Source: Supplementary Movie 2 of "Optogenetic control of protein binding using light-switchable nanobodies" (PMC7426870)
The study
The authors insert a blue-light-sensitive LOV domain (AsLOV2) into loops of nanobodies, small single-domain binding proteins, and test whether light alters binding to the nanobody's target protein in cells and in vitro.

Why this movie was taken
It tests one LOV-nanobody chimera in living cells through repeated light cycles. HEK293T cells express an anti-mCherry nanobody (LaM8) with a LOV insertion, fused to an infrared fluorescent protein (iRFP), and its target mCherry tethered to the plasma membrane (mCherry-CAAX). Only the iRFP channel is shown, in greyscale: brightness reports where the nanobody fusion is. mCherry is not shown. The supplement gives the insertion site as AK74; the main text's citation order could instead suggest GG15, so the variant is not fully certain. Single panel, one frame every 20 s for 30 min; timer mm:ss; scale bar 10 µm. 450 nm light is toggled on and off; a blue box at lower left marks light on.

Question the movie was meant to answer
Does the distribution of the nanobody within the cell change when blue light is switched on or off, and if so, how, how fast, and does it repeat over cycles?

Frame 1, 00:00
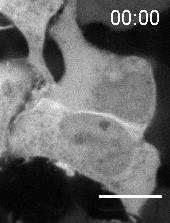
These HEK293T cells carry a two-part binding system: mCherry-CAAX, anchored by its lipidated tail to the inner face of the plasma membrane, and a soluble LaM8 nanobody with AsLOV2 inserted in one of its loops, tagged with iRFP. Nanobody that binds mCherry is held at the membrane, while unbound nanobody diffuses through the cell, so the iRFP pattern reads out binding. From other work, blue light makes AsLOV2's flavin bond to a cysteine and its Jα helix undock and unfold; in darkness this reverses within a minute or so. The experiment asks whether that shape change reaches the mCherry-binding surface, in either direction.

No light marker is shown, so this is the dark state, and most of the nanobody appears unbound. iRFP fills the cytoplasm and is only slightly weaker in the large oval nucleus of the lower cell, where darker patches are probably nucleoli. Free edges carry little or no rim. The contact between the two central cells is brighter, which suggests some binding in the dark, although two membranes lie side by side there and cell overlap could add signal. Because mCherry is not shown, how much target each cell has is unknown.

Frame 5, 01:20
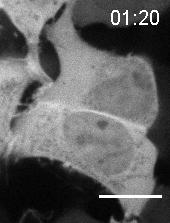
With no light marker yet, the nanobody stays mostly unbound. iRFP still fills cytoplasm and nucleus, the upper cell's outer edge keeps only a faint rim, and the contact between the two central cells remains the brightest line. That steadiness over 80 s gives a dark baseline against which a light response can be judged.

The cells themselves are moving. The left-hand cell and the central pair draw apart, widening the cleft between them step by step until thin strands span its lower part, probably retraction fibres or remaining adhesions. Just above, the junction between the neighbouring cell's narrow process and the left-hand cell brightens, more likely from cell overlap or thickness than from binding. The bright patch on the lower cell's free edge shrinks, perhaps a ruffle being withdrawn. The upper cell's nucleus becomes better outlined and shows a darker patch, possibly a nucleolus, as cell shape or focus shifts. Such local brightness changes occur without light, so they should not be counted as switching.

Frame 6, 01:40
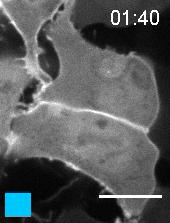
Blue light switches the nanobody toward binding. In the first frame with the light marker on, at most 20 s after the last dark frame, iRFP leaves the cytoplasm and collects at the plasma membrane in all the main cells. Free edges that had little or no rim are now outlined, and the contact between the central cells, with two membranes side by side, is sharper. Thin processes, including a fibre below the lower cell that was barely visible before, stand out because they are nearly all membrane. Cytoplasmic loss with membrane gain in several cells at once argues against bleaching or cell movement.

Probably, undocking of Jα frees or reshapes the mCherry-binding surface, and diffusion delivers nanobody to the membrane within seconds. The nuclei, slightly dimmer than cytoplasm in the dark, now match or slightly exceed it, probably because nuclear nanobody must leave through pores and lags behind. The speckled patch in the upper cell may be mCherry-CAAX on internal membranes or a surface fold.

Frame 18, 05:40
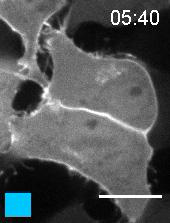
Under sustained blue light the nanobody stays bound at the membrane. Free edges and the central contact remain outlined for the full four minutes with little further gain, so most recruitment was done by the first lit frame. Steady illumination probably re-excites AsLOV2 as fast as it relaxes. The cytoplasm still holds plenty of iRFP, perhaps because nanobody exceeds available mCherry or the lit form binds incompletely.

The nuclei catch up more slowly. Early in the light the upper cell's nucleus was brighter than its cytoplasm, but it now nearly matches it, with a dark spot, probably a nucleolus, standing out. This supports slow nuclear exit, though focus may contribute. The speckled patch persists beside that nucleus, which favours mCherry-CAAX on Golgi or endosomal membranes over the surface fold suggested earlier.

Meanwhile the upper cell withdraws its arm from its neighbour, leaving thin membrane strands, and short filopodia come and go along its free edge. Cells were already moving in darkness, so light need not be the cause.

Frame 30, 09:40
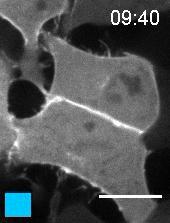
The nanobody stays at the plasma membrane through eight minutes of blue light, so binding is being maintained rather than building up or adapting. The central contact and the lower cell's free edge keep their bright line, while cytoplasm and nucleus hold a similar diffuse pool. The upper cell's outer rim looks softer by 09:40, but with the contact unchanged this is more likely membrane tilt or focus than release.

In the upper cell, a second dark area appears near the outer edge of the nucleus at 07:00 and enlarges, while the speckled perinuclear patch dwindles to a thin streak. Probably the nucleus is turning or shifting through the focal plane, bringing another nucleolus into view and carrying the Golgi-like membranes out of it; neither change shows lost binding.

The membranes remain mobile: a small ring forms at the inner end of the contact by 07:00, perhaps a fold or trapped pocket, and flattens by 09:40 as the contact straightens.

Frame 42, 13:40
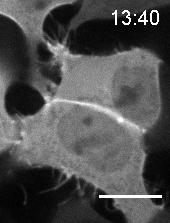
Returning to darkness releases the nanobody from the membrane. Recruitment held through 13:20, the last frame with the light marker; by 13:40, the first dark frame, cytoplasm has brightened in both central cells and membrane outlines lose contrast. Release is therefore visible within 20 s, with roughly a third to two-fifths of the lower cell's eventual cytoplasmic recovery already made. This fits Jα redocking as AsLOV2 relaxes and probably restoring the weak-binding shape. The central contact dims only slightly and stays brightest, through release still under way, residual dark binding or its paired membranes.

Both nuclei now stand out as darker ovals, although the lower cell's was barely distinguishable at 13:20. The nuclei themselves have not dimmed; the cytoplasm has brightened around them. Freed nanobody refills cytoplasm first and probably enters the nucleus slowly through pores, mirroring the nuclear lag after light-on. This opposite shift in two cells supports transport over focus.

Before release, the lower cell's smooth free edge became fringed with filopodia or retraction fibres, its contact with the left-hand cell broke into loops, and the central contact bowed toward the upper cell. The fibres persist in darkness, so this remodelling does not track binding.

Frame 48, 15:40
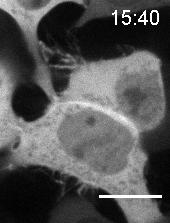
The nanobody keeps coming off the membrane in darkness, and release is clearly slower than recruitment. Both central cells' cytoplasm brightens stepwise from 13:40 to about 15:00, then changes little, while free-edge rims sink into it. Light-on recruitment was largely done within 20 s, so this minute-scale course probably reflects thermal relaxation of AsLOV2, with diffusion much faster. The central contact still stands out but is broader and softer, perhaps from tilted or overlapping membranes plus some dark binding.

The nuclei brighten less than the cytoplasm, so the lower cell's nucleus is now sharply outlined, more so than in the first dark period. This supports slow entry through pores, though a shift in focus could add contrast. Small dark specks in the lower cell's cytoplasm are probably organelles excluding the freed nanobody.

The upper cell pulls further from its neighbour's narrow process, leaving a cleft spanned by shifting strands, probably retraction fibres. The bright knot where they met fades, consistent with release as well as separation.

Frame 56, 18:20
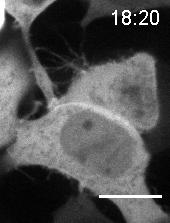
The nanobody stays released: after almost five minutes of darkness the cytoplasm remains filled with iRFP, and free edges carry only weak rims. The central contact fades a little further but stays visible, so residual dark binding or its paired, tilted membranes are now likelier than release still under way. The lower cell's nucleus remains clearly darker than its cytoplasm, with no obvious catching up. If pores limit entry, refilling takes longer than several minutes, plausible for a fusion of roughly 65 kDa or more, but a different focal plane could also contribute.

Cell shape changes much more than binding. The neighbour's narrow process thins along its upper length into a tether, leaving a thicker segment below, while short bridges to the upper cell give way to long, fine strands, probably retraction fibres under tension. The left-hand cell spreads into the rounded gap beside the lower cell, where a curled protrusion appears by 18:20. The lower cell's fringe becomes sparse. All this happens in darkness, again separating motility from switching.

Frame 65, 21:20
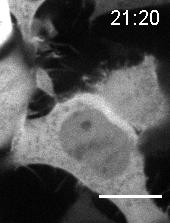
The nanobody stays released through about eight minutes of darkness, with cytoplasm still filled and free-edge rims weak. The central contact nevertheless broadens into a bright band from about 20:00. Without light or matching rims elsewhere, this probably reflects the two cells overlapping or their shared membranes tilting, not renewed binding.

The lower cell's nucleus remains darker than its cytoplasm, at about 0.7 of it, and has brightened by only a few percent since 18:20. That is compatible with slow entry through pores: both nuclei kept their iRFP when light came on and lost it only gradually through the light period, so exchange was slow then too. Steady partial exclusion could also contribute. The upper cell's nuclear shadow fades into its cytoplasm by 21:20 as that cell shrinks back and changes shape, probably leaving the nucleus out of the focal plane.

The neighbour's tether thins and loses visible continuity by 20:00, leaving a spindle-shaped segment joined to the lower cell; it may have broken or left focus. Beside it, curled membrane, probably a ruffle, appears by 19:20, forms a ring by 20:20, then breaks up by 21:20, while bridging strands thin out. Motility again proceeds without switching.

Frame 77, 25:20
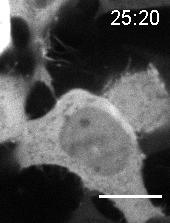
The nanobody remains released through almost 12 minutes of darkness, with iRFP still filling the cytoplasm and no general return of membrane rims. The bright central band now becomes informative: as the upper cell withdraws from the lower cell's crest, the exposed edge there keeps only a weak rim, while the band persists where the cells still touch. That supports paired or overlapping membranes as its main source, with some dark binding still possible.

The lower cell's nucleus is still darker than its cytoplasm, but it is slowly gaining iRFP: by 25:20 it is nearly a tenth brighter than at 18:20, and its ratio to nearby cytoplasm has risen from about two-thirds to over three-quarters. The neighbouring cytoplasm has not brightened with it, so this favours slow refilling through pores over purely steady exclusion. A small bright spot inside the nucleus from 24:00 may be a fold of the nuclear envelope holding cytoplasm.

The neighbour's spindle-shaped segment is again continuous with the process above by 24:40, so the tether I thought might have broken more likely left focus, although regrowth is possible. Its side keeps throwing out short-lived folds and strands, probably ruffles, whose brightness without light reflects stacked membrane rather than switching.

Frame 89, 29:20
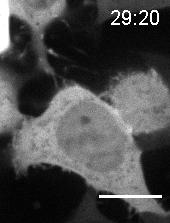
The nanobody remains released through almost 16 minutes of darkness: cytoplasm stays filled and no general membrane rim returns, so the dark state is stable. With only one light period so far, repeatability remains untested. The band at the central contact narrows to a thin line as the upper cell peels away, opening a small pocket at its inner end by 29:20. Narrowing without any light change supports overlapping or tilted membranes as the source of its earlier breadth. The remaining line and bright lower end could still include some dark binding.

The lower cell's nucleus stays darker than its cytoplasm but continues to brighten, approaching its level before the light. The slow refilling seen earlier is therefore still in progress.

The lower cell is also losing its other contacts. The neighbour's process stays attached by a tapering tip until about 26:40, then frays, leaving only fine strands by 28:40, probably retraction fibres. From 26:40 the lower cell's border with the left-hand cell becomes ragged, and a cleft opens between them by 28:00. Probably adhesions are giving way under cortical tension, independently of nanobody switching.

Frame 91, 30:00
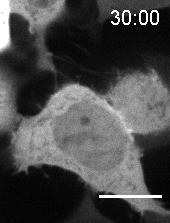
The nanobody ends the recording released, after more than 16 minutes of darkness: iRFP fills the cytoplasm, free edges have no renewed rim, and the light marker has not returned. The movie therefore shows one complete cycle, with recruitment within 20 s of light and release over a minute or so of darkness. Rebinding in a second light period is not tested here.

The central contact becomes dimmer and more broken, with its brightest point still at the outer end. This fits changing membrane overlap more than altered binding. The pocket at its inner end shrinks to a faint slit by 30:00, so the cells' separation there is not steady, unless most of the pocket left focus.

The neighbour's process ends bluntly, held to the lower cell by one fine fibre. Short filopodia or retraction fibres appear on the lower cell's opposite edge. Its nucleus remains darker than the cytoplasm, though it has regained most of the iRFP it lost in the light, and its outline shifts, probably through slight rotation or refocusing.

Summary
HEK293T cells hold mCherry at the plasma membrane through a CAAX tail, while the iRFP-tagged LOV nanobody moves through cytoplasm and nucleus unless it binds. In the first dark period (00:00–01:20) most nanobody was diffuse, with a bright line only where the central cells touch. By 01:40, the first lit frame, a quarter or more of the cytoplasmic signal had gone and nanobody outlined free edges and thin processes. It stayed there, with little further gain, through 13:20. Probably, light-driven Jα undocking frees or reshapes the mCherry-binding surface, and continued light keeps AsLOV2 in that state. By 13:40, the first dark frame, the membrane outlines were losing contrast and the cytoplasm brightening. This levelled off by about 15:00, with a time constant near half a minute in the lower cell, the same order as thermal relaxation of free AsLOV2 (about 55 s; PMC3867380). Nanobody then remained released to 30:00. The nuclei followed much more slowly, over many minutes. Meanwhile the cells retracted, lost contacts and trailed fine strands. That movement began before the light and continued after it, so it did not track binding.

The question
The nanobody's distribution changes in both directions: blue light moves it from cytoplasm to plasma membrane, and darkness returns it. Recruitment is largely complete within 20 s, the frame interval, so its true speed is unresolved. Release is visible within 20 s of the last lit frame and takes a minute or so. Compare 01:20 with 01:40, then 13:20 with 13:40 and 15:00; 00:00, 05:40 and 15:40 show the three states. The movie answers direction clearly and speed approximately, but not repeatability: there is only one light period (01:40–13:20), followed by over 16 minutes of darkness. Without the mCherry channel or a light-insensitive nanobody, it cannot by itself prove mCherry-specific binding. The paper's companion movies help: beads labelled as carrying LaM8-AK74 also brighten in light in soluble mCherry, and cells labelled LaM8-GG15 respond in the opposite direction, which argues against a general effect of blue light.

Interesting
1. The nuclear pool lags by minutes. Both central nuclei kept their iRFP when light came on, drained by roughly a sixth over the light period, and did not change at light-off. The lower nucleus then slowly regained most of that loss by 30:00, its ratio to nearby cytoplasm rising from about two-thirds to over three-quarters. Slow pore passage of a large fusion explains this; there is no sharp size cutoff, but 40–60 kDa is often cited as an effective limit (PMC9437005). Confidence is moderate to high, because focus also changed. Photobleach nuclear iRFP, and measure z-stacks with and without mCherry.

2. A speckled patch beside the upper cell's nucleus gained contrast in light (05:40), and a smaller one appeared in the lower cell. Nanobody may bind mCherry-CAAX on Golgi or endosomal membranes. Confidence is low to moderate: both patches faded during the light, and the upper cell's last thin streak was lost by 14:00, when focus and release cannot be separated. Image mCherry with a Golgi marker over several cycles.

3. The central contact stayed bright in darkness (15:40, 21:20), then narrowed as the cells separated. Membrane overlap probably explains most of it, with some dark binding possible; confidence is moderate. Divide iRFP by an independent membrane dye, and compare cells lacking mCherry-CAAX or carrying a nanobody that cannot bind.

